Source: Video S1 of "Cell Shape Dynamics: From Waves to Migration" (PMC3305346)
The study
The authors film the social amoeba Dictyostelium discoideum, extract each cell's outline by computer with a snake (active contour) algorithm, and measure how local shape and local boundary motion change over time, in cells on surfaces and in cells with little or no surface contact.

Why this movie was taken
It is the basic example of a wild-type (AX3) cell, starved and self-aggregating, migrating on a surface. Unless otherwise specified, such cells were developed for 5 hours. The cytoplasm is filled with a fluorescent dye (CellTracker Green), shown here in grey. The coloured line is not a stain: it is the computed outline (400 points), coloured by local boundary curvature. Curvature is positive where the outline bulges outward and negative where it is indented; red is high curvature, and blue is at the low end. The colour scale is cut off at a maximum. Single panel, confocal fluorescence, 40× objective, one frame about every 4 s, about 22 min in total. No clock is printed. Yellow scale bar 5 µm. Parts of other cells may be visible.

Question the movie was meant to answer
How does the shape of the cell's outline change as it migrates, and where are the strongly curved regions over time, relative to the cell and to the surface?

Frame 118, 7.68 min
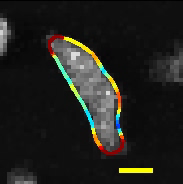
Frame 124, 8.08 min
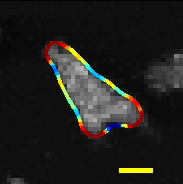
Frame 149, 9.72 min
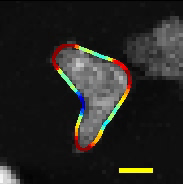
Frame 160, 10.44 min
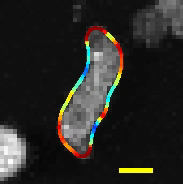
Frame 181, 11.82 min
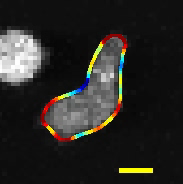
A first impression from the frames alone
Abandoned front corners protrude again. Seen: a mid-flank shoulder sharpens from about 7.8 min and becomes the new front by 8.3 min. An outer shoulder does the same from about 12.1 min. A possible third case is the side corner with an indentation behind it, present around 13.2-14.45 min, near which a dim patch and then a bump appear at 14.58-15.04 min. Inference: retired fronts may keep local signalling, actin-building capacity or adhesion that makes them preferred restart sites, a short spatial memory. High curvature itself could also attract actin nucleators.

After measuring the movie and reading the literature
Crawling amoeba re-extends two recently stopped front corners
Twice in this 22-minute movie a corner of the amoeba's front stopped for about half a minute and pushed out again just as the rival protrusion died, which fits published pseudopod alternation; in two cells, recently active edge was not a preferred restart site overall.

The decisive test, many cells with signalling reporters, cannot be run here. What could be counted speaks against a general preference: restarts began on recently active edge in 3 of 11 cases in this cell and 7 of 28 in a second cell, against 0.40 and 0.36 expected from quiet edge at the same distance from the front.

Two of the three reported events are nevertheless real. I placed the outlines in surface coordinates using Video S10; the track reproduces Fig 1A. In the first, a shoulder was still during frames 104-114, then advanced at up to about 12 µm/min, about 39 s after its last protrusion. It was flattening beforehand, so its sharpening is the new protrusion and not a preceding signal. In the second, the lower-right corner stopped near frame 174, crept back, and restarted near 183 after about 31 s; it did not become a lasting front. In both, the rival protrusion was dying: the first rival slowed from 6.2 to -1.4 µm/min over frames 115-119, the second from 5.4 to -0.4 over 179-182. Both restarts began on nearly flat edge beside the corner.

The third event is different. Dim out-of-focus patches appear off the edge, the snake jumps towards them, the upper one gives a brief bump and the lower-right one leads the new front. This looks like off-surface protrusion coming into focus (inference).

Convex quiet edge did restart more often than flat or concave edge in both cells (risk ratios 6.1 and 3.3). Yet in S1 the event-level curvature rank is near chance (0.57 ± 0.07) and in S3 only 0.63 ± 0.05, slow bulges count as convex, and S3 rests on approximate registration. A short memory cannot be excluded with so few events.

The best explanation is ordinary splitting and alternation: one corner extends, the other takes over, and the first resumes as the second stops. The timing is seen; the cause is untested. The source paper describes zig-zag protrusion and fading side peaks as a record of past front activity, and Fig 6 plots the first event without comment. The nearest known paper, PMC7877599, reports that the third pseudopod often starts where the first did, after a spell of inhibition; PMC3310873 models this as cortical memory. What remains is two more examples in one cell.

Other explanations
1. A memory making retired corners generally preferred (10%, as a rule visible in these two cells). For: two cases; a short-lived form is published. Against: restarts on edge active 5-24 frames earlier were 3 of 11 in S1 (expected 0.40 from matched quiet edge) and 7 of 28 in S3 (expected 0.36). Edge-point risk ratio 0.38 (0.03-0.98) in S1 and 0.41 (0.21-0.64) in S3; with shape read 20-32 s earlier, 1.01 and 1.68 in S1 (uninformative) and 0.46-0.52 in S3. At the lowest threshold S1 is 4 of 8, expected 0.58.
2. Convex shape favours protrusion (20-30%, compatible with the best explanation). For: edge-point risk ratio 6.1 (3.6-10.4) in S1 and 3.3 (2.1-4.7) in S3, 3.7 and 3.2 at 20 s lag; event-level curvature rank 0.63 ± 0.05 in S3 (chance 0.5). Against: S1 rank only 0.57 ± 0.07; 0 of 3 recently active S1 restarts started on convex edge (threshold 4), against 5 of 7 in S3; slow bulges make themselves convex; closest-distance speed is lower in concave edge; at 32 s lag the S1 interval is unbounded.
3. Chance (10-15%): side edge is laid down by the front, so about a third of matched quiet edge was recently active anyway.
4. Focus or snake artefact: rejected for cases 1 and 2, where cytoplasm fills the protrusion; likely for outline details of case 3.
These are not mutually exclusive, so the figures do not sum to one.

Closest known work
Nearest: PMC7877599 (passages read), Dictyostelium: about 20 s positional memory needing SCAR/WAVE; a stopped P1 site is first inhibited, then P3 often starts from P1's position after P2 stops. Same: order of events in cases 1 and 2. Differs: many pseudopods, mutants and reporters; shorter mean delay. Nothing new is left beyond two more examples.
PMC3310873 (passages read): excitable cortex and memory model, where pseudopod activity leaves cortex temporarily more excitable after local inhibition; tested on Dictyostelium tracks. Same as the first reader's inference.
PMC2668753 (passages read): about 2000 pseudopods; alternating splits, Y-shaped splits, and de novo pseudopods at regions inactive for two minutes, consistent with most of my restarts lying on edge not recently active.
PMC3305346 (source, opened): zig-zag protrusion, surface-fixed side peaks.
PMC7465517 and PMC2864235 seen only as search abstracts.

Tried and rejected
Outline-only registration: on S1 it underestimates step length by about 25-30%, and net displacement by about 40% in an earlier version. S1 therefore uses S10. S3 had to use the outline-only method (correlation 0.79-0.89 with S10 steps on S1), so S3 numbers are less exact. Its flagged events were partly inspected by eye: a branching, multi-lobed cell, some with a neighbour touching, so not clean copies of cases 1 and 2.
Event scans at three thresholds: S1 17-20 events, 8-15 restarts; S3 39-45 events, 23-31 restarts; no excess on recently active edge at any threshold in S1, and about at or below expectation in S3 (7 of 23, 7 of 28, 6 of 31; expected 0.36, 0.36, 0.24). Counts differ slightly between calls because the time step and filters differ. First edge-point version without lag or rear exclusion gave the same directions.
Control: curvature rank is 0.79 at actively protruding sites and 0.44 at the same surface site 20 s later, so the measure detects tips.
Not run: test in more cells or with reporters (no such data here); footprint test of shoulders in S4 (viewed only). Neighbouring points are not independent; intervals use 10-frame block resampling.

